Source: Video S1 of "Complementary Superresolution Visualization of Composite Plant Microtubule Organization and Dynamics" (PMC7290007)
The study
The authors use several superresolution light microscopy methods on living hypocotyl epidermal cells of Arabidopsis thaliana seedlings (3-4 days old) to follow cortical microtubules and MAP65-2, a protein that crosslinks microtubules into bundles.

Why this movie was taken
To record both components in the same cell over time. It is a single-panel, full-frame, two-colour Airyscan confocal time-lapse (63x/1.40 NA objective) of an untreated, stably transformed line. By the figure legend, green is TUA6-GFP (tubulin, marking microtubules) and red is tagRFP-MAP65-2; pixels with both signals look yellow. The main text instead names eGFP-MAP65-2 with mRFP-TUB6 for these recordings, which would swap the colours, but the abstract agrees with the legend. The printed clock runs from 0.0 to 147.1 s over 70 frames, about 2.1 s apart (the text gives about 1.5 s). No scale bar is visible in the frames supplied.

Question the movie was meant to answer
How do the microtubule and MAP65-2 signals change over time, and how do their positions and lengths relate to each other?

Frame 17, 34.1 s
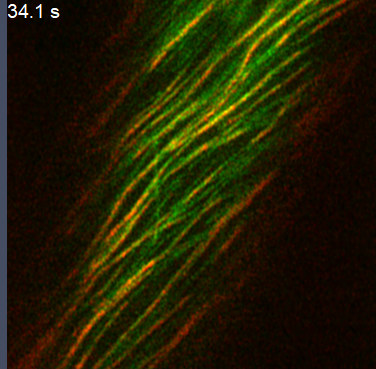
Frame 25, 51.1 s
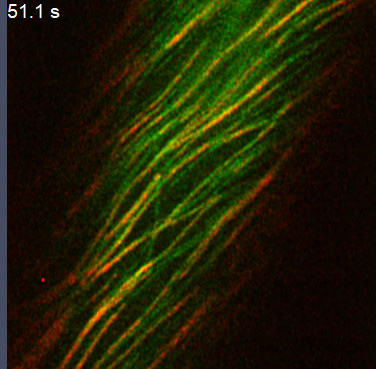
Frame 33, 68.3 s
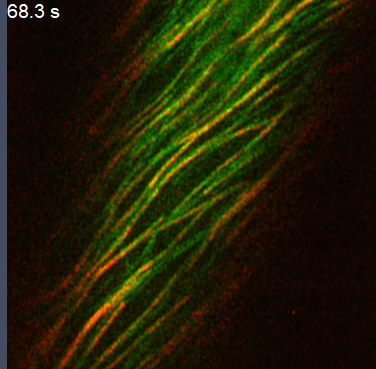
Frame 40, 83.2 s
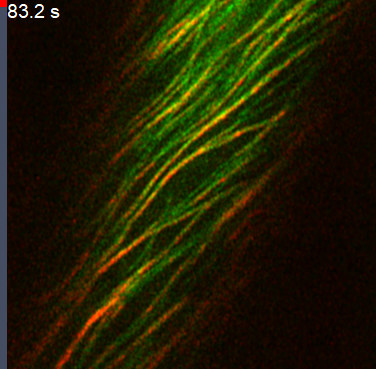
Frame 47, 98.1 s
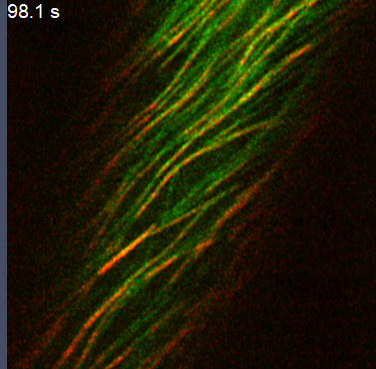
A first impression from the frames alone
A co-aligned, closely spaced group of microtubules stays almost free of MAP65-2. Seen: many fine tubulin lines run nearly parallel in this fan, yet most carry little MAP65-2 for nearly two minutes, while bundles on either side are strongly decorated and occasional short stretches within the fan load. This weakens the notes' account that overlap geometry alone decides loading, because alignment is present here. Known: MAP65 proteins favour antiparallel microtubules at a bridging distance of tens of nanometres. Inference: the fan may share one polarity (for example, branches from common parents), be spaced too far apart to bridge, or carry a local MAP65 modification that lowers binding.

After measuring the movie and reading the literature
MAP65-2 comes and goes with changing microtubules
In one plant cell, a patch of parallel microtubules that looked free of the bundling protein MAP65-2 in fact loads and loses it repeatedly, and in 16 of 17 such changes the tubulin line itself brightens or dims at the same time, so being aligned is not the same as overlapping.

What cannot be tested comes first: this movie cannot count microtubules within a line, mark their ends, resolve gaps near the bridging distance or show depth. The cause is therefore inferred; the timing is seen, in one fan of one cell.

The first reader described aligned tubulin lines in mid-cell that stay almost free of MAP65-2 for nearly two minutes, and took this as evidence against overlap deciding loading. The fan is real, as aligned as a decorated bundle and low in average red. The persistence is not: 57% of clear ridge observations carry MAP65-2, 79% of 140 persistent positions load at some time, and the loaded fraction swings between 0.39 and 0.81.

Loading follows change in the tubulin line. In an unbiased search, 16 of 17 MAP65-2 gains and losses in the fan came with a tubulin step in the same direction; same-sign pixels were 97.9% against 42% after time shifting. Some patches echo a neighbouring line, so the independent number is smaller. The reverse is looser: 10 of 24 tubulin steps brought no matching MAP65-2 step. That rules out colour bleed-through and fits lone microtubules arriving bare, but also fits close pairs left unbridged. On two lines the edges sweep like growing and shrinking ends. A clean doubling of tubulin, which would mark a partner joining, appeared on one chosen line but not generally: larger loading patches often rose more than twofold.

Aligned is not overlapping. Resolved neighbours lie 10-18 pixels apart, lines about 4 wide, so by the paper's line width hundreds of nanometres, against a 25 nm bridge. Loading fronts on two lines move both ways, against one shared polarity, though ends were unmarked.

Matched for background ratio and brightness, the fan is nearly ordinary, except for more bare mid-brightness lines, 0.32 against 0.23. The cell's shift from red flanks to green centre contributes to the impression. Focus alone is unlikely, because adjacent fan lines hold still at the frame-46 loss, though at frames 11 and 31 some other lines also gain. Late loading rules out bleaching.

The paper states that MAP65-2 lasts only as long as an overlap, and its Figs 4 and 7 show bare aligned lines. The nearest other paper opened reports apparently single microtubules lacking MAP65-6 and -7. The other two movies show MAP65-2 only. The finding does not weaken the overlap account; what is new is only the counts in this fan.

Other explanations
(a) Fan pairs left bare because they share polarity: about 12%. Two of three loading fronts tracked move down-left, and one moves up-right as well as down-left (2 lines); if these are plus ends polarity is mixed, which speaks against a uniform fan. Ends were not marked, so this is not excluded for individual pairs; the 10 of 24 tubulin steps without red leave it room.
(b) Local modification lowering binding: about 4%. MAP65-2 loads within a few frames on the same lines, and matched loading is near that elsewhere.
(c) Focus or chromatic effect as main cause: about 12%. It does contribute, since the ratio changes smoothly from flank to centre. Against it as main cause: at frame 46 red on line 61.5 falls 107 to 24 while line 54 stays 27 to 28 and line 74 60 to 62. Neighbours are not always still: at frame 11 line 14 also gains (red 27 to 71), and at frame 31 lines 25 and 92 gain 21-26 in red.
(d) Bleaching: about 2%; new red appears late (frame 62, 23 to 72).

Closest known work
PMC10630750 (opened), nearest: in Arabidopsis hypocotyl, MAP65-6 and -7 label bundles but not apparently single microtubules, said to replicate MAP65-1 and -2 (Lucas 2011, known here only through citations). Same cell type and rule; differs in isoform beside tubulin and is not a step analysis. Its sparse MAP65-7 in guard cells, possibly from parallel polarity, is a precedent for rival (a).
PMC3578873 (opened): MAP65-1 crosslinks antiparallel microtubules at about 30 nm in vitro but at 0.1 uM also binds single ones, so bare singles are not absolute.
PMC7290007 (source, opened).
Left as new: only the step counts in this one fan; no new rule.

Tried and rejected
Raw red/green as a loading measure: follows a flank-to-centre gradient. Unmatched fan-versus-rest comparison: seemed to support the finding, mostly gone after matching background ratio. A clean one-versus-two brightness step: held on a hand-picked line but not across patches, so withdrawn as evidence of a count. The 89-100% same-sign figure came from 5 edges on 2 hand-picked lines; the unbiased search replaces it. Fig. 7 scale not transferred. Peak spacing counts resolved lines only. Which channel leads was not resolved. Pixels come from one cell, so no p-value is given.

